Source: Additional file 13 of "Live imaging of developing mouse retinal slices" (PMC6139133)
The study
The authors set up a method for culturing 200 µm vibratome slices of newborn mouse retina, embedded in agarose against a glass-bottom dish, and filming them in cross-section on an inverted confocal microscope at 37 °C and 5% CO2. They use it to follow cells and structures inside cells in the developing retina.

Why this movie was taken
It is an example of imaging a structure inside cells across the retinal thickness. The retina is from a postnatal day 0 (P0) Mito-Dendra mouse, which carries a fluorescent mitochondrial reporter; no other treatment is stated. Three panels show the same field: apparently transmitted light (left), fluorescence in red (middle) and their overlay (right). The panels are not labelled, and the paper does not say whether the red is photoconverted Dendra or a display colour. The retinal layers and orientation are not marked either. Z-stacks of 6 images spanning 14.4 µm were taken every 10 min, from 0 to 530 min (clock printed). Scale bar 50 µm.

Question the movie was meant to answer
What can be seen of mitochondria, and of any change in them over time, across the thickness of a cultured retinal slice?

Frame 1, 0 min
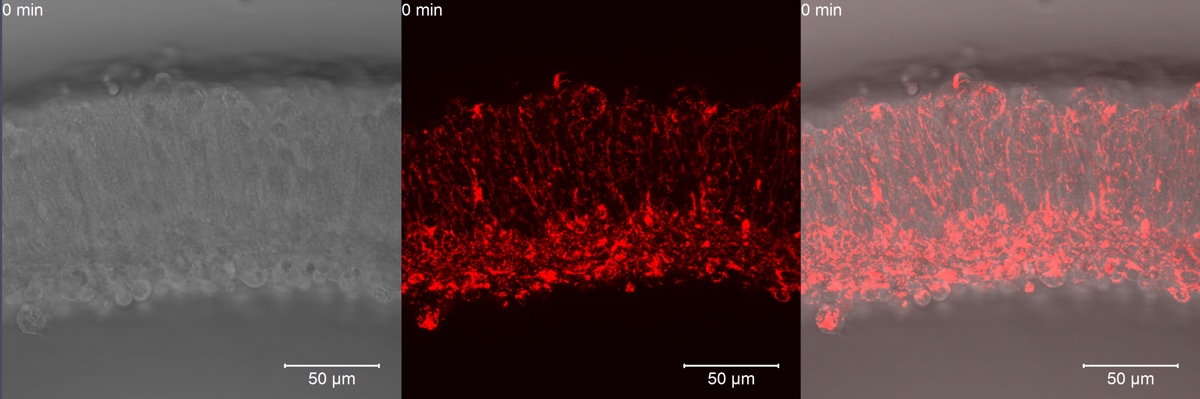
At birth the mouse retina is still being built. In other work at P0, elongated progenitors span the neuroblastic layer, moving their nuclei along the apical-basal axis and rounding up to divide at the apical, outer surface. Newborn ganglion and amacrine cells settle on the inner, vitreal side and weave the inner plexiform layer. Mitochondria supply ATP and buffer calcium, and they are carried along microtubules, fuse and divide. Mito-Dendra labels them, so the movie tests how their arrangement differs with depth and whether it holds over about nine hours in culture.

The slice starts with a clear division. Through the thicker zone, mitochondria form thin, broken threads running radially, as expected in slender processes squeezed between packed nuclei. Toward the opposite face they crowd into a dense, multidirectional band, probably the differentiating inner retina, where larger cell bodies and growing neurites hold more mitochondria; this makes the sparse side the likely apical one. A few rounded cells there carry peripheral mitochondria and could be dividing progenitors, though cut or stressed cells could look similar. Rounded cells also bulge from the presumed vitreal face, one nearly detached and packed with label, perhaps displaced by slicing. Stacked planes overlap, so brightness alone cannot count mitochondria per cell.

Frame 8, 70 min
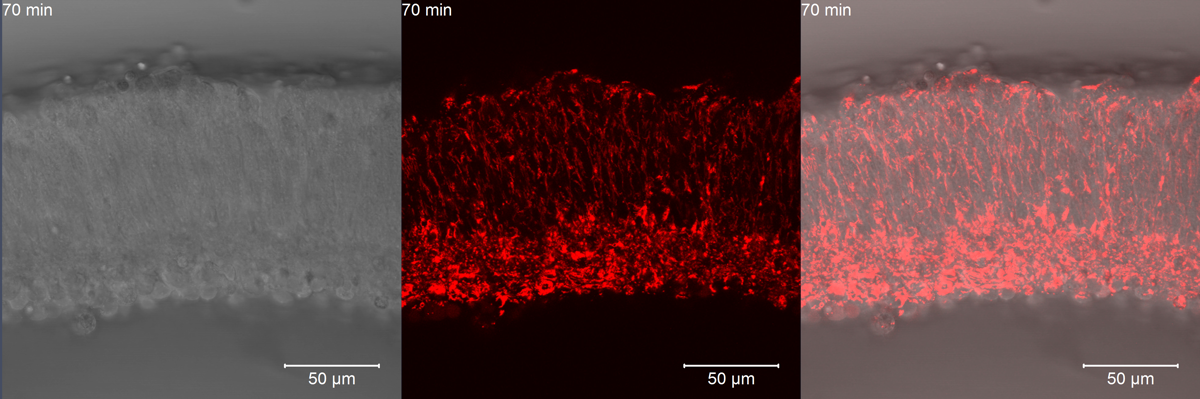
The slice keeps its mitochondrial layering for the first 70 min while the retina widens radially, from about 110 to 120 µm between its labelled edges. Nearly all of this is in the presumed neuroblastic zone, where the radial threads become slightly better aligned. Individual threads rearrange, but 10 min sampling cannot separate transport, fusion or fission from cells moving through the imaged depth.

One mitochondria-rich cell body just outside the inner band shifts several micrometres toward it by 40 min, its mitochondria then ringing a dark, nucleus-sized space, and fades by 70 min. It could be a newborn neuron translocating inward, or a cell leaving the stack; no division is resolved.

The nearly detached cell, about 15 µm across and granular, travels roughly 28 µm along the vitreal face, changing outline and putting out fine fringes. Its mitochondria disperse and dim as it goes, probably because it turns and leaves focus rather than dies. A vitreal macrophage is a good candidate, since such cells are present at P0 (PMC11223341), but nothing here marks its identity. Beside it, smooth round bodies at the tissue face show a weak, even label without mitochondria, clearer by 50–70 min. They are probably swollen cells or blebs whose reporter is no longer held in mitochondria, though autofluorescence is possible.

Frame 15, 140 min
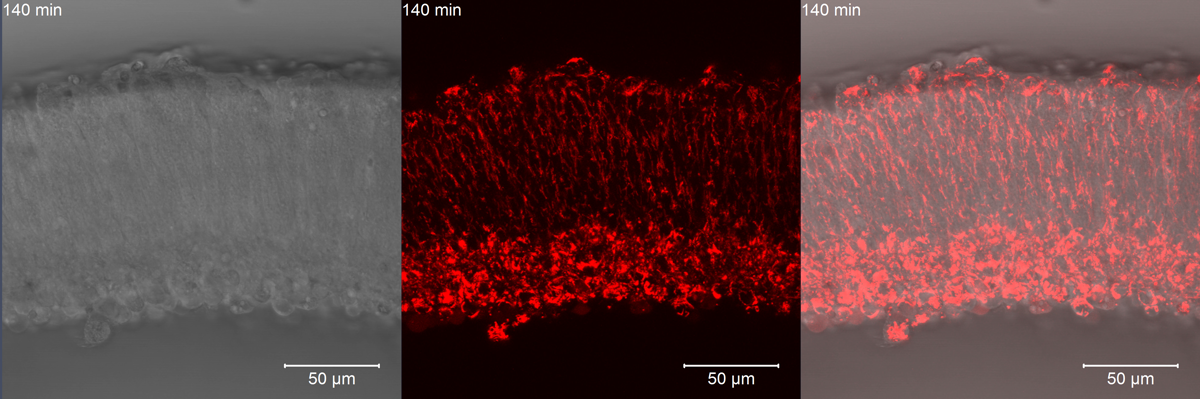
The retina keeps its two-part mitochondrial layout to 140 min and goes on widening, to about 130 µm, again through the neuroblastic zone. Radial threads there keep roughly the same length and similar alignment, so the zone grows taller without its mitochondria breaking up. Inside the inner band, nucleus-sized gaps stand out among dense mitochondria, as expected of neuron bodies with mitochondria in a thin rim of cytoplasm. Clusters projecting from the band's outer edge become less prominent; cells may have settled inward, but I cannot follow single cells there.

The granular cell stays just beyond the vitreal face, moving only several micrometres in 70 min while its fringes and outline keep changing. It blurs for several time points, then sharpens, and its label builds from a small spot at 100–120 min to a bright cluster filling it by 140 min. The same cell therefore regains its mitochondrial signal, which argues against mitochondrial loss through death and favours turning or movement through the imaged depth.

More evenly labelled round bodies line the vitreal face, their outlines sharp in both views, so swelling or blebbing of surface cells explains them better than blur. Along the presumed apical margin, rounded cells that were blurred beyond the tissue edge come into focus and some show label, so part of that change is one of depth. No division is resolved.

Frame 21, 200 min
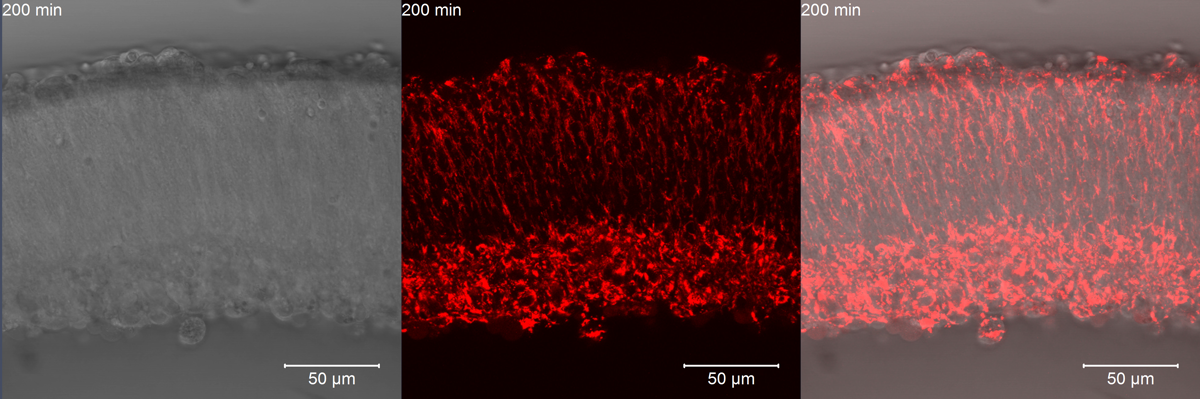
The retina holds its layered mitochondrial pattern to 200 min while widening to about 140 µm; the most active cell is still the granular one at the presumed vitreal face. It loses label from 150 min and blurs out by 170 min. At 190 min a cell of the same size and texture sits about 45 µm further along the face, and its mitochondria brighten by 200 min. It is probably the same cell after crossing outside the imaged depth, a jump of at least 45 µm in 30 min. Its changing outline and fringes favour crawling, as by a vitreal macrophage, though drifting is not excluded for that step.

Where it had rested, a smooth body about 18 µm wide with weak, even label and no mitochondria bulges from the tissue at 160–200 min. The bright patch beside it stays against the retina after the granular cell leaves, so it belongs to a separate, attached cell.

In the neuroblastic zone, one long oblique mitochondrial chain stands out near the inner band by 200 min, probably lying within one elongated process. Its appearance could reflect mitochondria spreading along that process or the process entering the stack. Perinuclear rings persist in the inner retina, with no general fragmentation visible.

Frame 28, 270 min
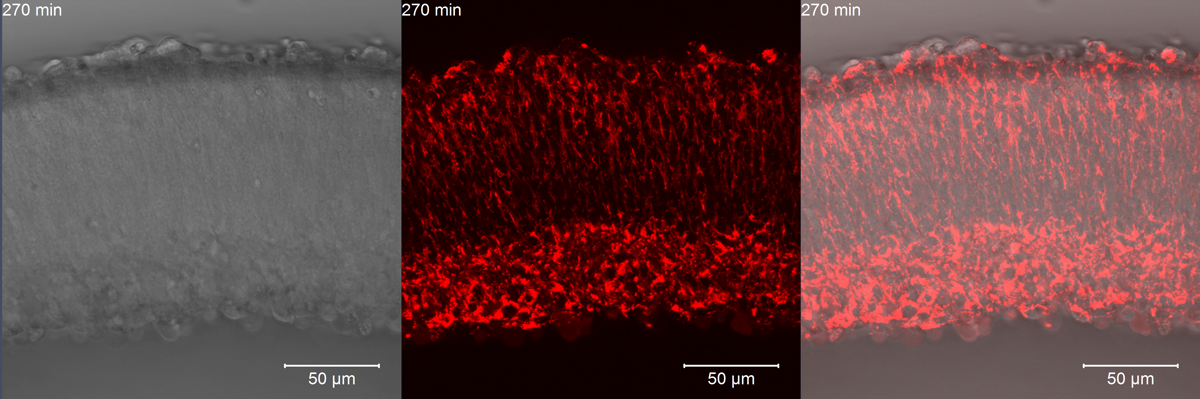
The inner retina now shows its cell bodies more plainly. At least one mitochondrial ring around a dark, nucleus-sized space stays in place through most of 200–270 min while its segments rearrange, and neighbouring rings sharpen. This suggests a settled neuron whose mitochondria shift around its nucleus, although some sharpening probably comes from focal drift.

At the vitreal face, the granular cell presses against the tissue beside a swelling body. Its mitochondria thin to scattered grains by 220 min. At 230 min a smooth sphere about 8 µm wide, with weak, even label, stands beside it; by 240 min the sphere is about 11 µm wide and the cell's mitochondria outline a ring. At 250–260 min the cell flattens over the sphere while its mitochondria contract to a smaller ring and then a patch, and by 270 min it is out of view. So fast a ballooning suggests a failing surface cell or bleb, and the contact looks like a phagocyte attending it, but uptake is not shown.

Other evenly labelled bodies along this face have sharp round outlines, so they are in focus and lack mitochondria. The oblique neuroblastic chain breaks up and partly re-forms, so mitochondria probably redistribute within a persisting process. Radial order holds without widespread fragmentation, as the retina reaches about 145 µm.

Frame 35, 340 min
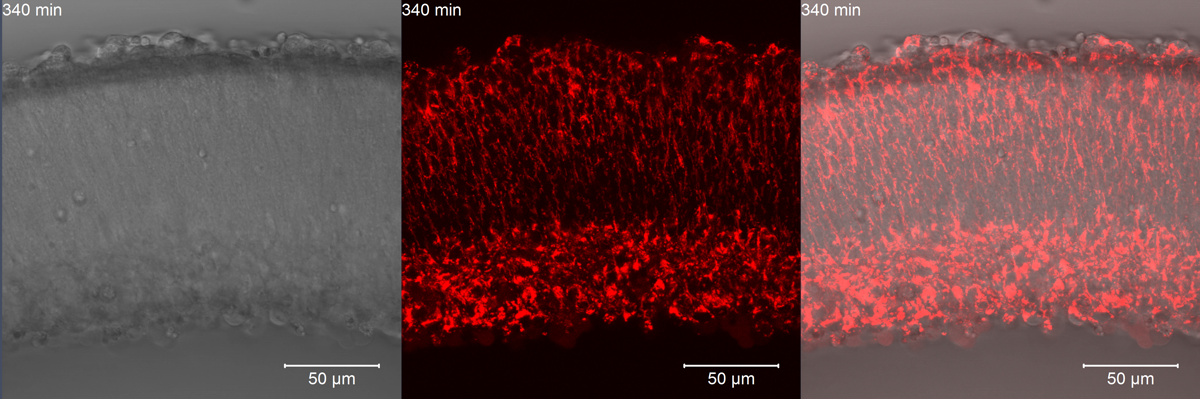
The presumed apical margin changes most, while radial threads persist through the neuroblastic zone. A bulging cell there carries an arch of mitochondria at 280 min. By 290–300 min the label outlines a smaller ring, which by 320 min stands apart from the labelled tissue edge at roughly half the arch's width, then dims by 340 min without vanishing. A round cell passing through the imaged depth fits this, as does a cell being shed; I see no division.

Just beneath, mitochondria form a denser mesh with several rounded, nucleus-sized gaps from 320 min. Rounded progenitor bodies near the apical surface could produce this, though a shifted plane could expose them too.

At the vitreal face, granular contents and bright mitochondria lie over the swollen body again at 280 min, then are gone by 290 min, leaving an evenly labelled, lobed body with small refractile granules. The granular cell may have moved on after handling it or broken down there; its fate is unresolved. Deeper in the inner retina, clear perinuclear rings give way to coarser patches by 340 min, from mitochondrial clustering, stress or a change of depth. Mitochondria stay dense in this band, but the transmitted view slowly darkens there and the smooth outlines of the vitreal-most cells are being lost, which suggests that surface neurons are deteriorating.

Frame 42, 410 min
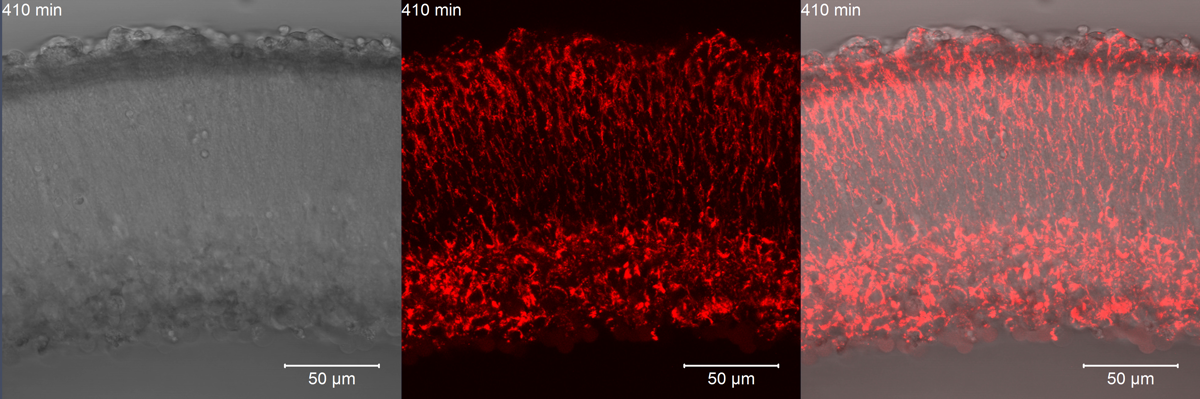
The inner retina regains clear perinuclear mitochondria. One neuron-like cell keeps its mitochondria around the same dark, nucleus-sized space from 350 to 410 min while the ring's segments shift, and a second ring clears nearby from 380 min. These bodies look settled, and the coarse patches at 340 min were probably partly a depth effect. The vitreal-most cells do worse: the rim of evenly labelled round bodies without mitochondria thickens from about 11 to 15 µm, and the transmitted view behind it turns darker and more granular, as expected if surface neurons swell and die.

At the inner edge of the neuroblastic zone, oblique mitochondrial chains emerge around 390 min, and by 410 min thick, elongated mitochondria converge on the inner band. They probably occupy processes of newborn neurons joining that layer, but I see no cell body travel along them, and processes entering the stack would look similar.

At the presumed apical margin, the small ring that dimmed at 340 min is clear again at 350 min, so that cell was passing through the imaged depth rather than dying. Elsewhere label spreads from a small patch into an arch nearly 30 µm across, wide for one progenitor, so several cells probably bulge together. Radial threads beneath stay continuous, without widespread fragmentation.

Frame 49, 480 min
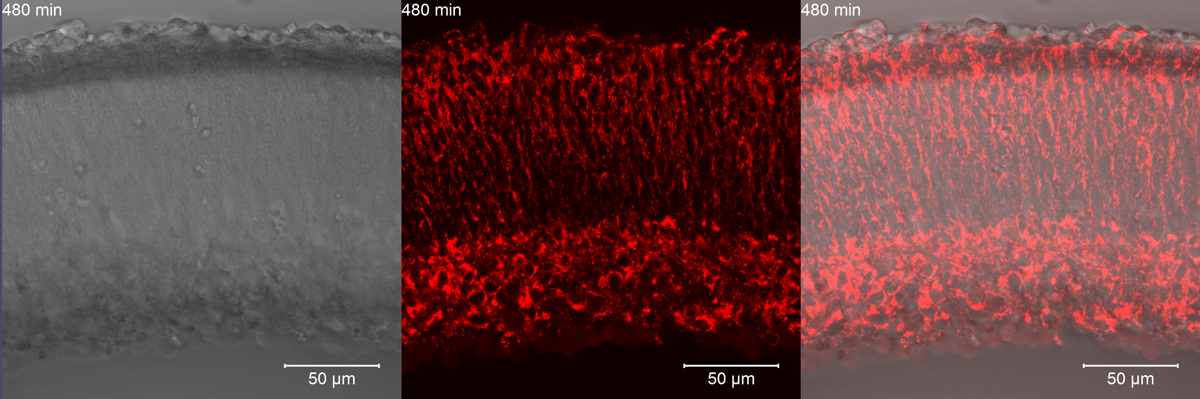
The presumed apical zone reorganizes while the retina keeps its radial threads and dense inner band, now about 170 µm apart at their labelled edges. Just beneath the apical margin, one granular mitochondrial cluster stays in place but contracts from roughly 15 µm long to a compact patch about half that size by 460–480 min. A cell there may be gathering its mitochondria as it rounds up, but this cluster has been visible since about 340 min, probably too long for ordinary mitotic rounding; stress or a partial exit from the stack fits better. A second cluster builds up nearby by 460–470 min, then shrinks by 480 min; neither yields two daughter cells.

The thick oblique chains entering the inner band shorten and break up by 430 min, and other elongated segments appear beside them later. Any processes there are therefore not steadily filling with mitochondria.

Several inner neurons keep perinuclear rings, but at the vitreal face the rim of evenly labelled bodies without mitochondria thickens from about 15 to 22 µm and becomes nearly continuous over much of the face. The transmitted view there is dark and granular, consistent with dying surface neurons. Small round bodies are also conspicuous in the neuroblastic zone; they could be dying cells or a depth effect, but the threads around them show no widespread fragmentation.

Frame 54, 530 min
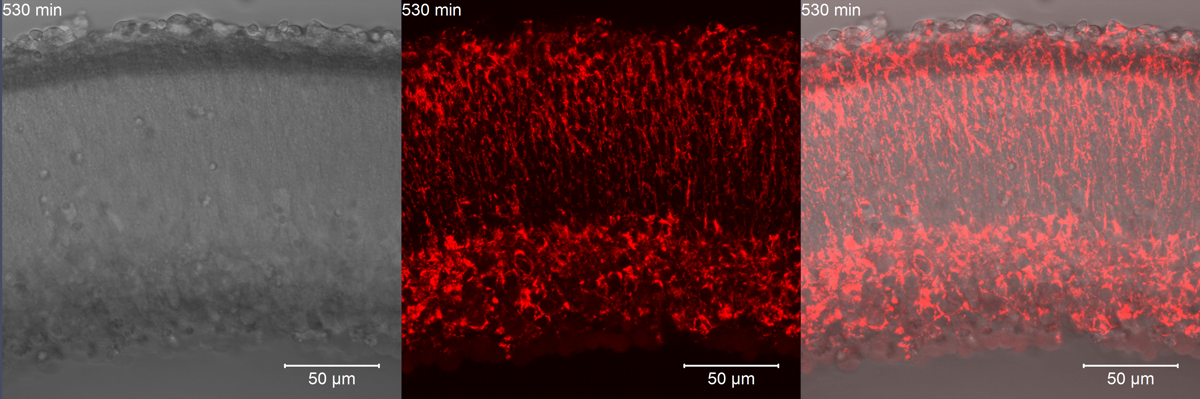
The retina ends the recording with its mitochondrial layers recognizable: radial threads of unchanged length cross the neuroblastic zone and a dense network fills most of the presumed inner retina. Widening has levelled off at about 170–175 µm between labelled edges. At the vitreal face, however, mitochondria are missing from a rim of evenly labelled round bodies about 26 µm deep, and the mitochondria left at its border are mostly scattered grains and short beads.

One inner neuron-like cell stays put, its mitochondria circling a gap roughly 10 µm across. Label along its outer rim thickens and thins while the ring survives, suggesting mitochondria shift around a settled nucleus. A neighbour fares differently: its ring is intact at 510 min, broken at 520 min and gone by 530 min, leaving a weak, even label. It may be losing mitochondrial structure as the surface cells have, or slipping out of the stack so that overlapping cytoplasm shows.

Just outside the inner band, short mitochondrial segments appear from 510 min. A newborn neuron may be carrying mitochondria inward, but no cell body is seen arriving. Apical cells show no resolved division, so the earlier possible rounding remains unconfirmed.

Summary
At birth, retinal progenitors and young neurons lie radially in the neuroblastic zone, while differentiating neurons gather on the inner side. Mitochondria follow this plan: thin radial threads in slender cells, and a dense, multidirectional network in the presumed inner retina, both present from 0 to 530 min. Inner cells that look like neurons hold mitochondria around nucleus-sized gaps, and some rings stay in place while their segments shift (200–270 and 350–530 min). Oblique chains near the inner band appear and break up (about 200–430 min), probably within cell processes.

Layer order holds, but layer dimensions do not. The labelled retina thickens steadily from about 110 to 170–175 µm: the neuroblastic zone from about 66 to 107 µm, the mitochondria-bearing inner band from about 34 to 42 µm, and the rest in a growing vitreal rim. The two margins change most. At the vitreal face a granular, mitochondria-rich cell travels about 80 µm along the tissue by 190 min, probably by crawling, and meets a swelling body at 230–280 min. Round bodies with weak, even label and no mitochondria spread there from the first hour until they form a nearly continuous rim over much of the face, while the tissue behind them darkens in transmitted light. At the presumed apical margin, rounded cells come into focus and a denser mitochondrial mesh appears, especially after 280 min. No division is resolved.

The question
The movie answers partly. It clearly shows mitochondrial arrangement across the retina: radial threads versus a dense inner network at 0 min, still distinct at 530 min, with perinuclear rings clearest at 270 and 410 min. It also shows local rearrangement without general fragmentation: radial segments keep a median length near 5 µm throughout. The exception is the vitreal surface, where mitochondrial structure is lost. The movie cannot establish how individual mitochondria move, fuse or divide, because 10 min sampling misses intermediate steps and cells move through the 14.4 µm stack. Changes in density and brightness are likewise confounded by depth, slice spreading and overlap. The signal reports mitochondrial position and shape, not ATP production or membrane potential, and the layers are inferred without markers.

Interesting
1. The labelled retina thickens about 1.5-fold, mostly in the neuroblastic zone. Mitochondrial patterns move apart radially, with no matching spread along the slice. Another P0 slice in the same study shows no such widening of its zone of cycling nuclei over 530 min, so this is not a general feature of the culture. Slice settling, swelling or a shifted, oblique plane seem likelier than growth in nine hours. Deeper stacks with fixed landmarks and nuclear label would separate these.

2. Rounded cells become prominent along the presumed apical margin, and mitochondria thicken beneath them (140–530 min). Blurred round bodies already lie there at 0 min, so much of this may be cells entering focus. Progenitors could also be bulging out once support from the pigment epithelium is missing, if it was removed. I have low to moderate confidence in a true accumulation. Labelling junctions, nuclei, phospho-histone H3 and cleaved caspase-3 would test this.

3. Vitreal surface cells probably swell and die: the rim without mitochondria grows from about 8 to 26 µm, its bodies are sharply outlined, and one inner cell's ring breaks up at 520–530 min. In cultured retina, ganglion-cell death accelerates early, perhaps because their axons are cut (PMC3281910). The granular cell that presses on one swelling body may be a vitreal macrophage, which exists at P0 (PMC11223341). I am fairly sure of the spreading rim, less of its cause or of phagocytosis. RBPMS, IBA1, a death dye and a membrane-potential dye, with deeper stacks, would help.

